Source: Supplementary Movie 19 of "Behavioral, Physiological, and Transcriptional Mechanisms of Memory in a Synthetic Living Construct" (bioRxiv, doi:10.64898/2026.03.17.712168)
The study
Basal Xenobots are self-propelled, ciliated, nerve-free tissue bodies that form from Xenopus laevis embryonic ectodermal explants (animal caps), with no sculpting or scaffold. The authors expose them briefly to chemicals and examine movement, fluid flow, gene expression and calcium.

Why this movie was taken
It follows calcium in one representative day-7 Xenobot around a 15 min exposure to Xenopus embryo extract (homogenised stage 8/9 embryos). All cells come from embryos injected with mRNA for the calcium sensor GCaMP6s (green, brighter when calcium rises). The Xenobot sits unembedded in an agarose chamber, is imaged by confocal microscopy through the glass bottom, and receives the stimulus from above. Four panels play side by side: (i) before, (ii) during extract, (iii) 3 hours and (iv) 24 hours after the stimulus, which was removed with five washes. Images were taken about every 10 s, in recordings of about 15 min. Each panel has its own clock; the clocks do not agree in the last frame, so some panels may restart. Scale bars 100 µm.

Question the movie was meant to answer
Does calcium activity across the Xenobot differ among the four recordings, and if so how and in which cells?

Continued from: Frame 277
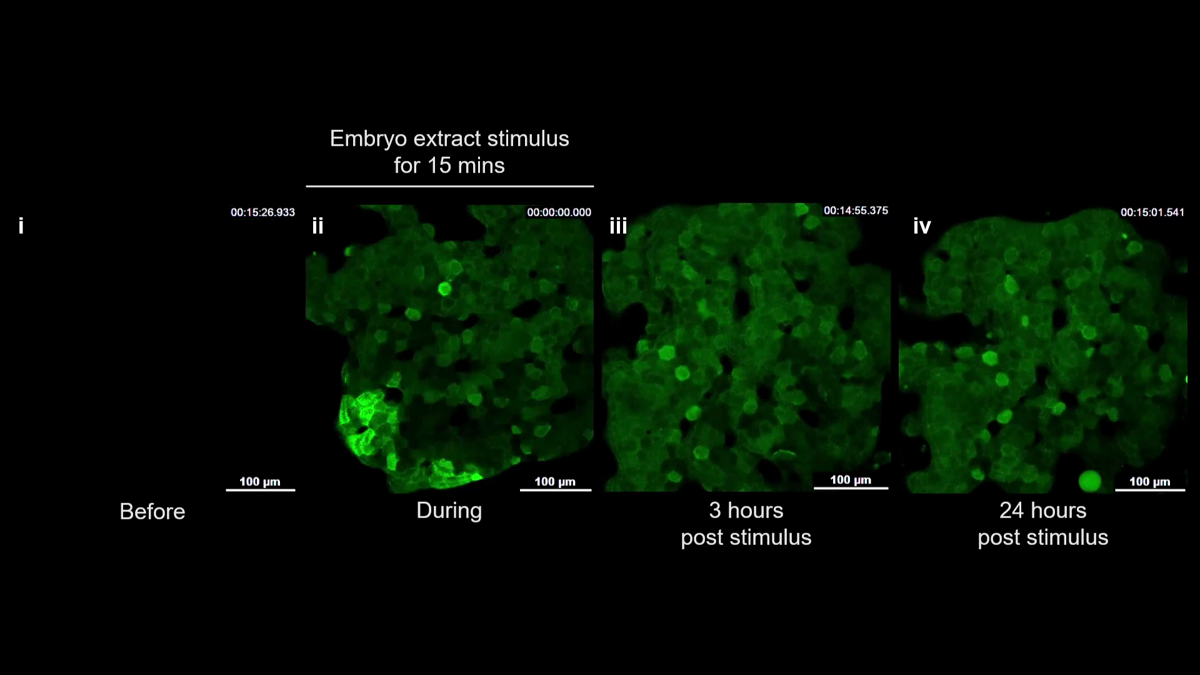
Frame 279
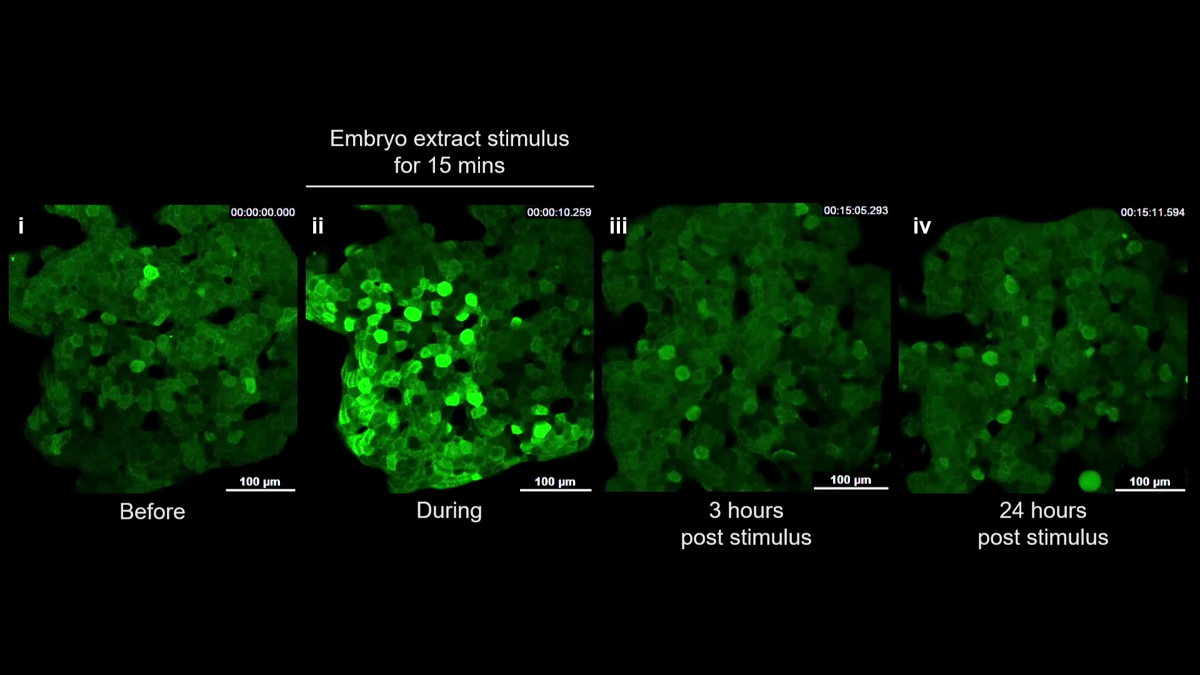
The Xenobot did nothing new in its first two recordings, which are replays: the pre-stimulus one has restarted, and the extract one repeats the jump of the calcium rise from the margin into about half the tissue. Side by side, they show what extract changes. The view is so similar that cells can be followed: the lower cell of the familiar pair becomes the intense rounded cell of the upper centre, and a resting cell below the upper tissue gap lights strongly by 10 s. Cells that pulsed before extract go on to rise about a third more than randomly chosen places. Several other compact responders look dim at rest, so they are not simply the cells already brightest, although resting GCaMP6s signal cannot settle sensor level or cell type. The lower tissue is the dimmest part before stimulus too, though about twice as bright as when the extract recording opens.

The far edge of the response follows the outlines of individual cells. Front speed is still limited by the 10 s between images.

At 3 hours cells barely change over these 10 s; at 24 hours a few compact cells shift slightly, with no spread to the sheet.

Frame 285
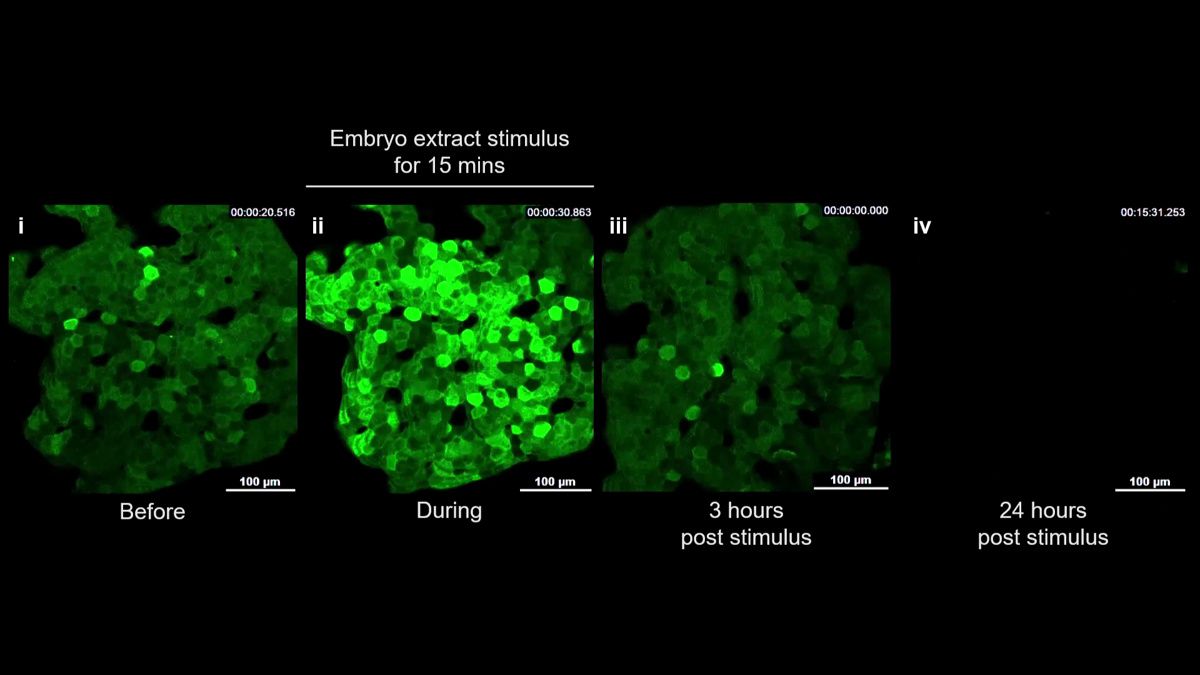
The Xenobot shows no new response: the extract recording is replaying its spread from 10 to 30 s. Compact cells ahead of the front again light first, with neighbouring sheet cells following by about 30 s, while the first-lit lateral margin fades and the upper far corner stays dim. The advancing edge is ragged, with dark cells left behind it, so cells differ in how they respond to the same signal. Such leaders fit an extracellular signal, though the movie cannot say whether it is extract or released ATP.

In the pre-stimulus replay, one cell near the lateral margin brightens alone, without recruiting neighbours. The 3 h recording restarts with one central compact cell bright that was dim at its end, and its sheet is slightly dimmer than it was 15 min later. If imaging settings matched, this argues against bleaching as a cause of the decline under extract. The 24 h recording has ended, so its blackness is not calcium loss.

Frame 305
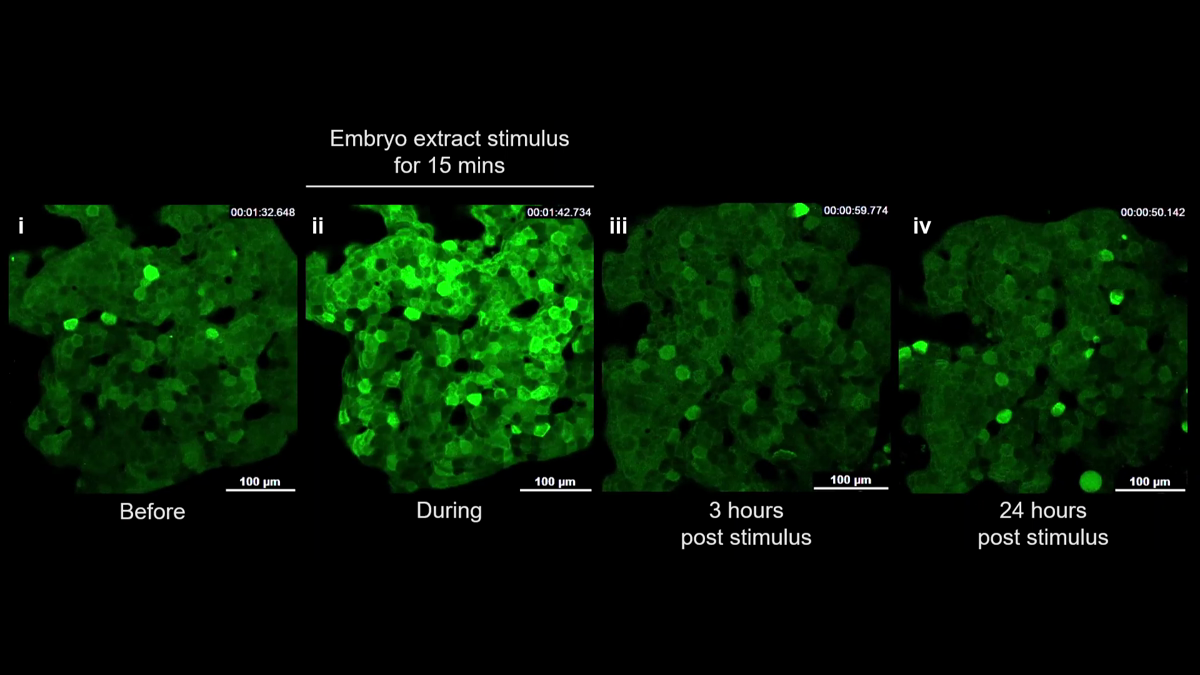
The Xenobot's 24 h recording has restarted, and its opening 50 s shows rapid, separate pulses of calcium in compact cells. One cell beside a tissue gap starts moderately bright, dims by 0:10 to 0:20 and flares again at 0:50. Others rise within a single 10 s interval and fade over tens of seconds. Brief ER release followed by pumping would fit, though calcium entry could contribute. At a lateral margin, one cell brightens by 0:30 and its neighbour by 0:40, which could be local recruitment, although coincidence is possible and nothing spreads further.

At 3 hours, one upper cell lights from 0:20 to 0:40, then fades. Before stimulus, two or three scattered cells brighten while a small cell just above the familiar pair flares by 0:20 and fades over the next minute; the pair's intense upper cell does not dim.

Under extract, the replay again recruits the far upper corner, then most of the sheet eases by 1:42 while staying well above rest.

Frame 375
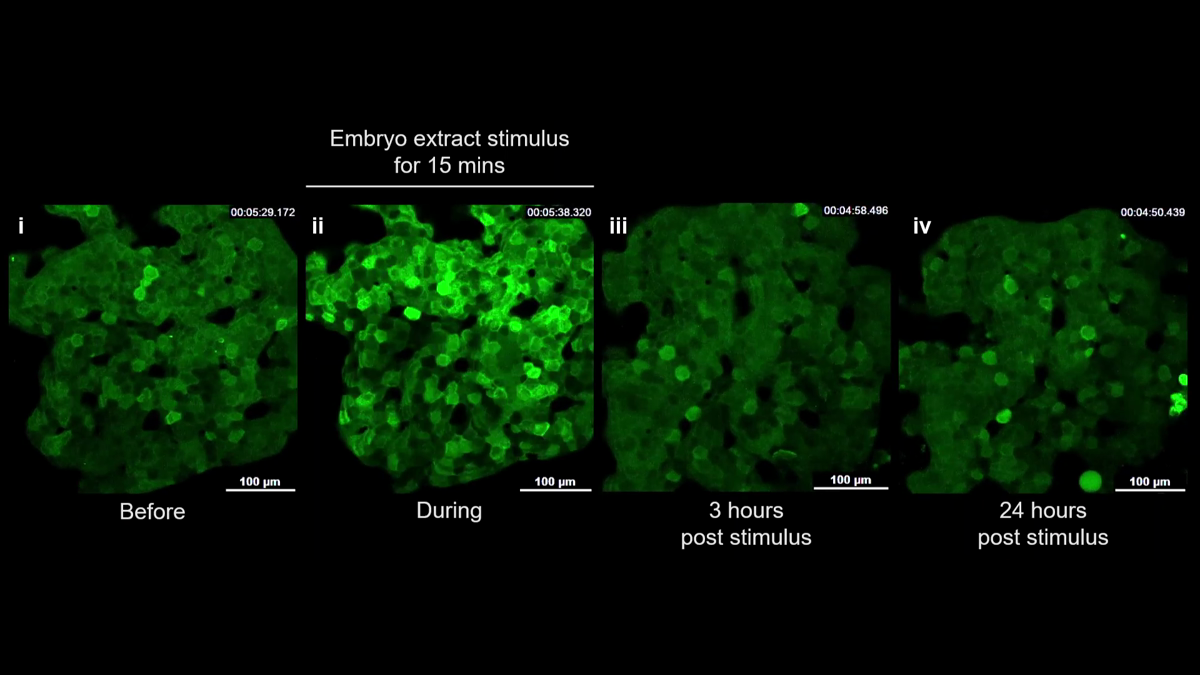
Under extract, the Xenobot's replayed decline separates cells that pulse from cells that hold their signal. A compact cell below the upper tissue gap and one near the upper centre stay intense from 1:42 to 5:38. Close to the latter, another cell dims at 3:35, recovers by 3:45, dims at 4:06 and is bright at 4:16; one lower cell is bright at 2:23 and again at 4:16. Fastest is a compact cell in the far half, which re-fires about every 30 to 60 s. The same cell fired only about three times in the whole pre-stimulus recording, so extract raises the rate of an existing pulsing behaviour. Repeated ER release would fit the pulsing cells, and sustained entry, weak pumping or saturated sensor the steady ones.

At 24 hours, a clump of intensely bright rounded bodies appears at one lateral margin at 4:50, partly over space that was empty just before, after a smaller one showed farther down the margin at 4:40. These are probably shed cells carried past by cilia-driven flow, so I would not read them as calcium signalling.

Before stimulus, separate cells flash, and the upper cell of the familiar pair flares near 4:58, then dims. At 3 hours, the edge cell pulses near 3:48 and 4:48 and is fading at 4:58, while other bright cells hold nearly steady.

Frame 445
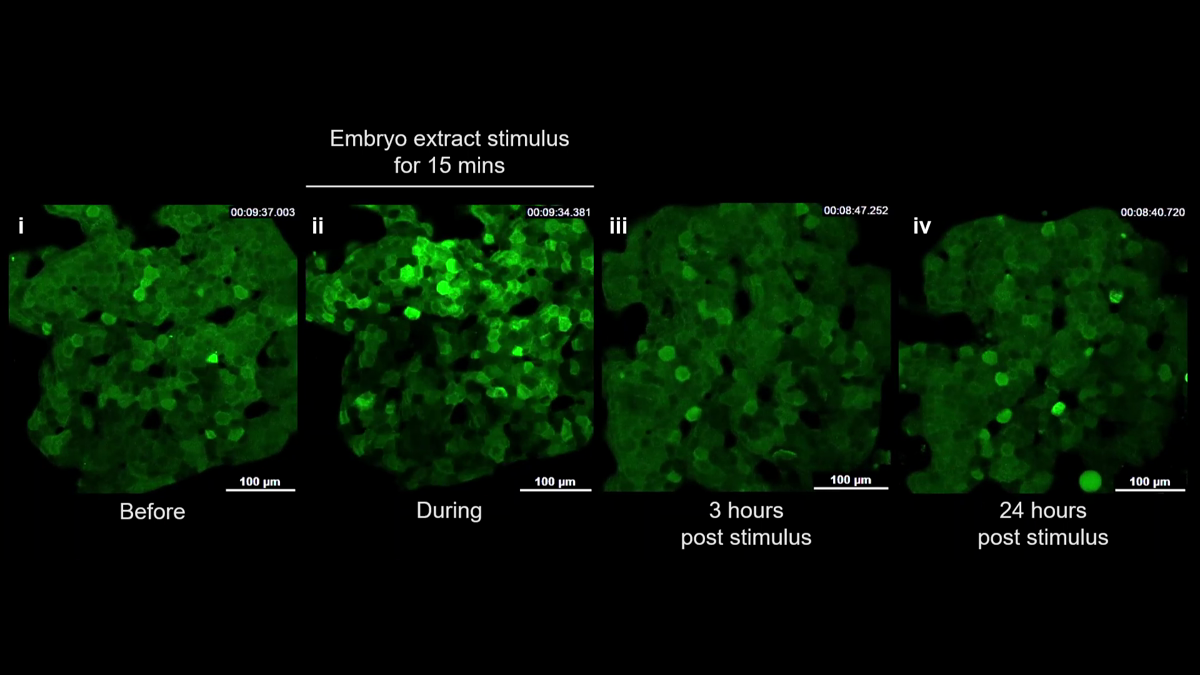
The Xenobot's replayed response to extract is retreating into small groups of active cells. The sheet fades without a front from 5:38 to 9:34, lower tissue first, while groups in the upper tissue take turns: one beside the upper centre is bright at 6:19, adjoining cells above at 7:00, then nearby cells rise again by 9:34 after a lull. Store release and refilling within local groups would fit, perhaps with some coupling. The upper-centre compact cell, steady until now, begins to dip, near 7:31, 8:30 and 9:14, recovering each time; the one below the tissue gap wavers less and stays intense.

Before stimulus, two neighbouring cells flash together at 6:51, but only one appears to fire again at 9:37, so adjacency does not guarantee shared activity. At 3 hours, brief single-cell flashes continue.

At 24 hours, the bright clump at the margin has moved about 50 µm along it by 5:20 and has largely left view by 5:30, as expected of loose cells swept past and not of a calcium burst in the tissue. A lower compact cell fires again at 7:30 to 8:00, while the sheet remains unrecruited.

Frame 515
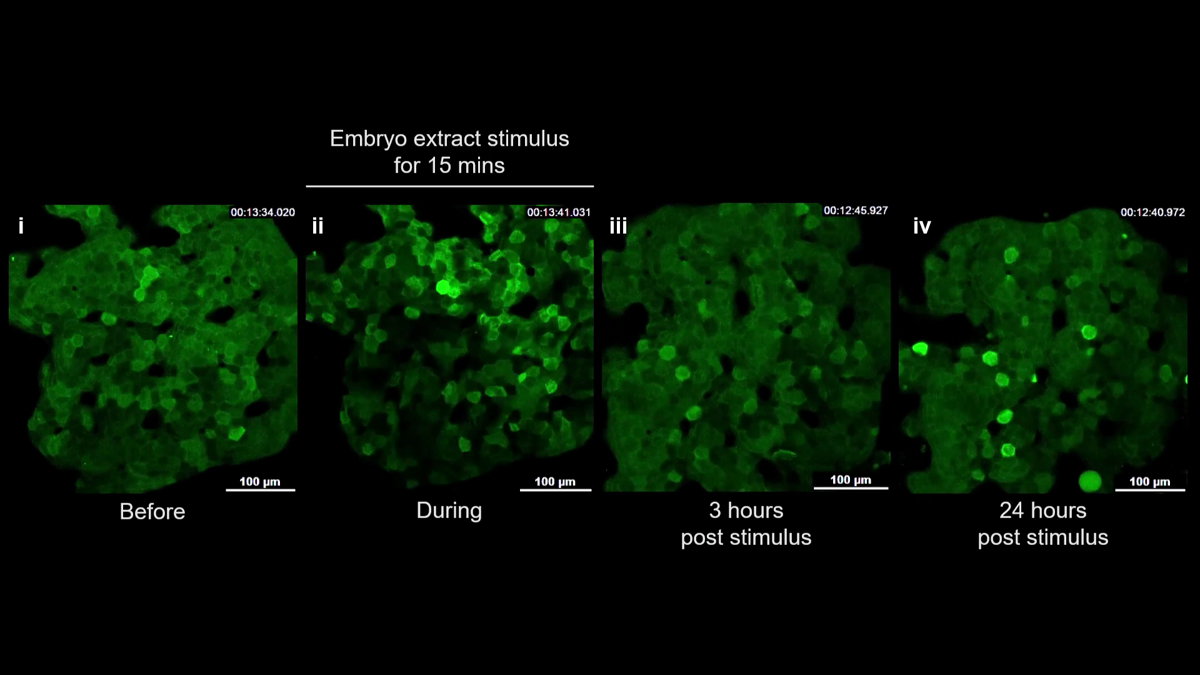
Under extract, the Xenobot's remaining response is now mostly repeated pulses in individual cells as the sheet's calcium keeps falling. The upper-centre compact cell cycles: low at 10:36, bright at 10:56, low at 11:17, bright from 11:37 to 11:58, low until 13:10 and bright again by 13:30 to 13:41. The cell below the tissue gap fades after 10:15, recovers at 13:00 and is dim by 13:41, when the upper-centre cell is bright. Cells in the same band that peak at different times each probably cycle their own stores, rather than following a common extract signal. A group at the lateral margin also flares at 12:18 and is dim by 13:00.

At 3 hours, many adjoining cells rise together along one upper lateral arm from about 10:26 and fade over the next minute. The response covers roughly 100 µm of tissue and includes sheet cells, so neighbours can still be recruited by a local trigger, perhaps through coupling or released ATP. Only separate flashes follow, for instance near 12:16 and 12:36.

At 24 hours, about six scattered compact cells are bright together at 12:40, most of them dimmer at 12:00, while the sheet between them stays dim. Independent firing at this rate would produce overlaps as large, so no shared cue is needed.

Before stimulus, the familiar pair pulses near 10:49.

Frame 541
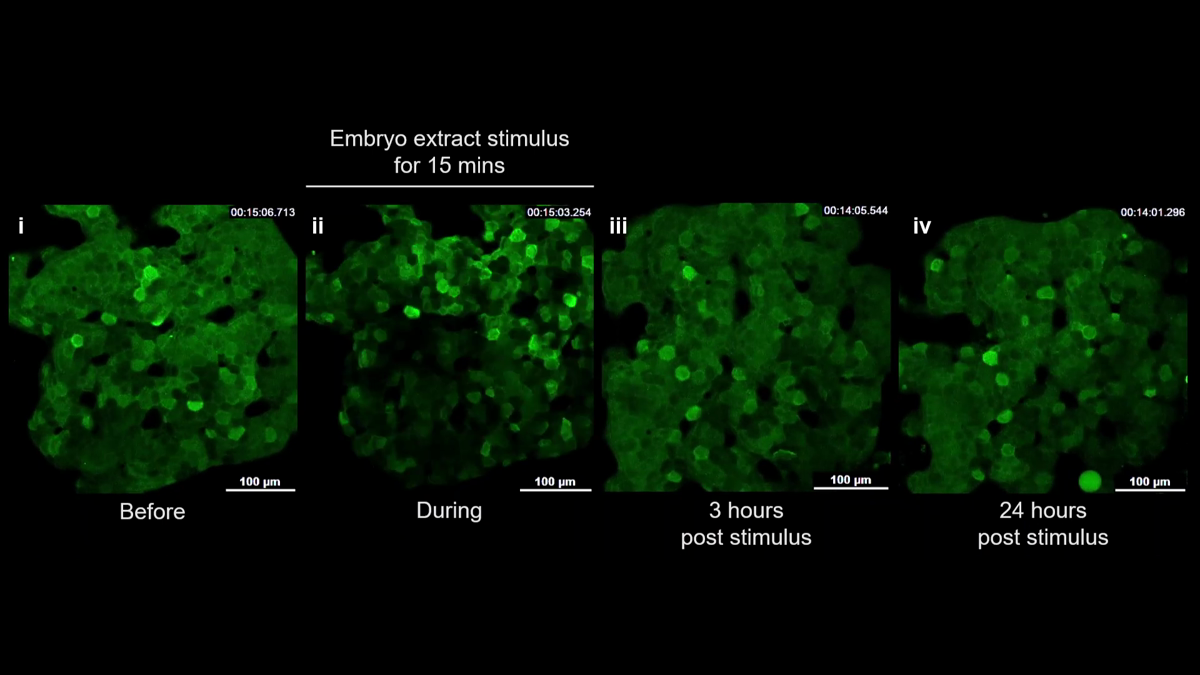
Under extract, the Xenobot's replayed response is now mainly brief pulses in separate upper-tissue cells. A compact cell lower in the active band is bright at 14:11, dim at 14:22, bright at 14:32 and dim again by 14:53. It has pulsed every 20 to 60 s through most of the exposure, so this is its continuing rhythm, outlasting the shared response. The upper-centre cell dips at 14:22 too, but the tissue's outlines and overall brightness hold steady, so a change of depth is not a good explanation. Fast, repeated ER release or puffs of entry would fit, and the shared dip may be coincidence. The cell below the tissue gap re-brightens at 15:03 after both have dimmed, which also speaks for independent cycling.

At 24 hours, the compact cells bright together at 12:40 fall out of step: the margin cell fades by 13:11, as an upper cell peaks, while the lowest stays bright until 13:31. This fits independent firing with unequal clearance.

At 3 hours, one upper cell flashes at 13:55 and is fading 10 s later, so excitability persists there. Before stimulus, separate cells flash while the familiar pair brightens.

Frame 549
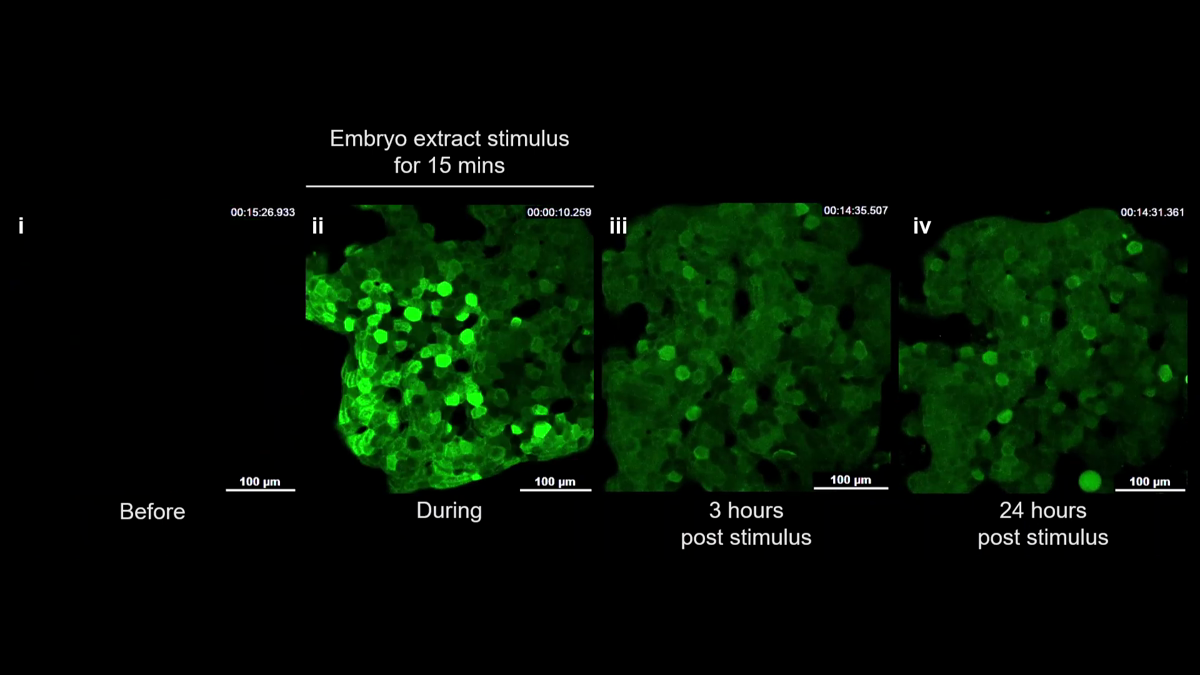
The Xenobot's extract recording has restarted, so this rise from margin to half the tissue is the first wave shown again. The replay links its start to its end: the upper-centre cell, already lit at onset, and the cell below the tissue gap, dimmer at onset and intense by 10 s, both appear to match cells still bright at 15:03. Some early compact responders therefore keep cycling calcium, while the first-lit margin is nearly dark by then, so a strong initial rise does not predict lasting activity.

Fine banding crosses several margin cells at 0:00 and 0:10, but similar bands are there before the stimulus and later in the response. They probably mark folded surfaces of cells on the steep margin, so they are no evidence that adding fluid jolted the tissue. Mechanical stimulation by the added fluid still cannot be excluded, because this movie has no vehicle control.

At 24 hours, an upper margin cell lights by 14:11, stays bright at 14:21 and is fading at 14:31, as a cell farther down that side brightens; the sheet remains unrecruited. At 3 hours, the upper cell fades and nothing spreads. The pre-stimulus recording has ended.

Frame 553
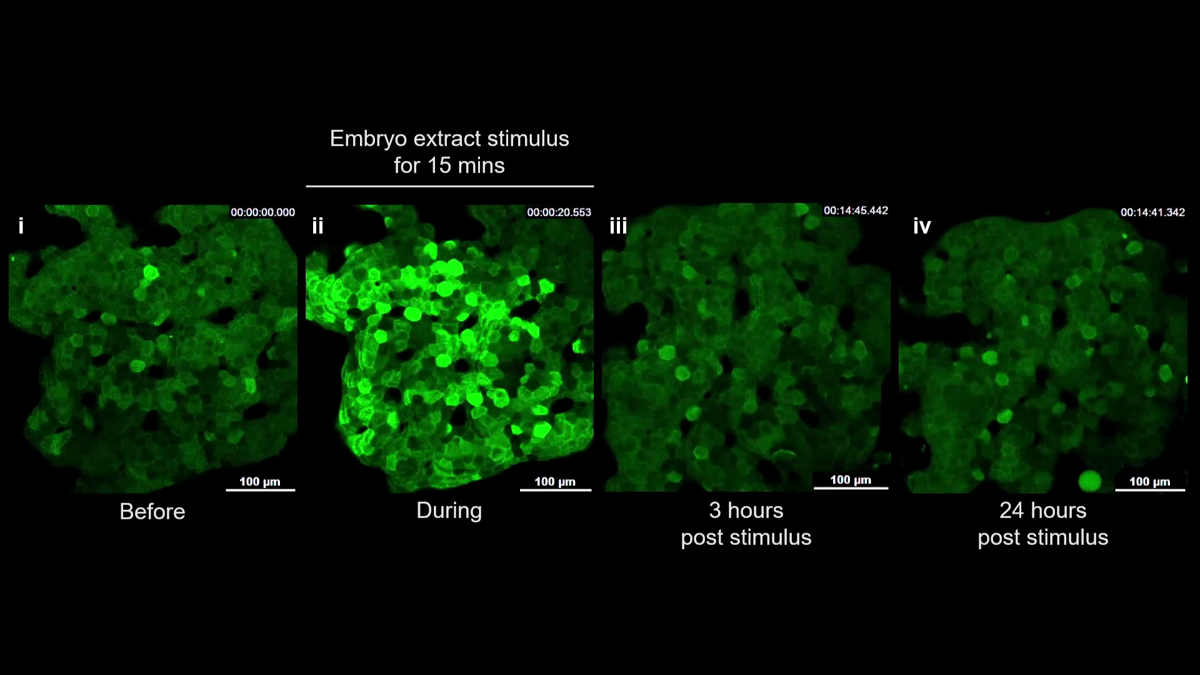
The Xenobot gives no new response to extract: this is the calcium wave's 10 to 20 s step shown again. In that step the rise spreads in two directions, filling the upper tissue above the first-lit margin and reaching compact cells deep in the far half, while the upper far corner stays dim. Spread on such a broad front fits an extracellular agent arriving beneath the body, but ATP relayed between cells would look similar.

The pre-stimulus recording restarts with one intense upper cell touching two moderately bright neighbours, so high calcium in one cell does not recruit the sheet at rest.

At 24 hours, the upper margin cell keeps fading, and so does the cell farther down that side. A large, evenly bright sphere at the lower edge does not change; it may be a shed or dying cell, so I would not count it as signalling. At 3 hours cells hold nearly steady.

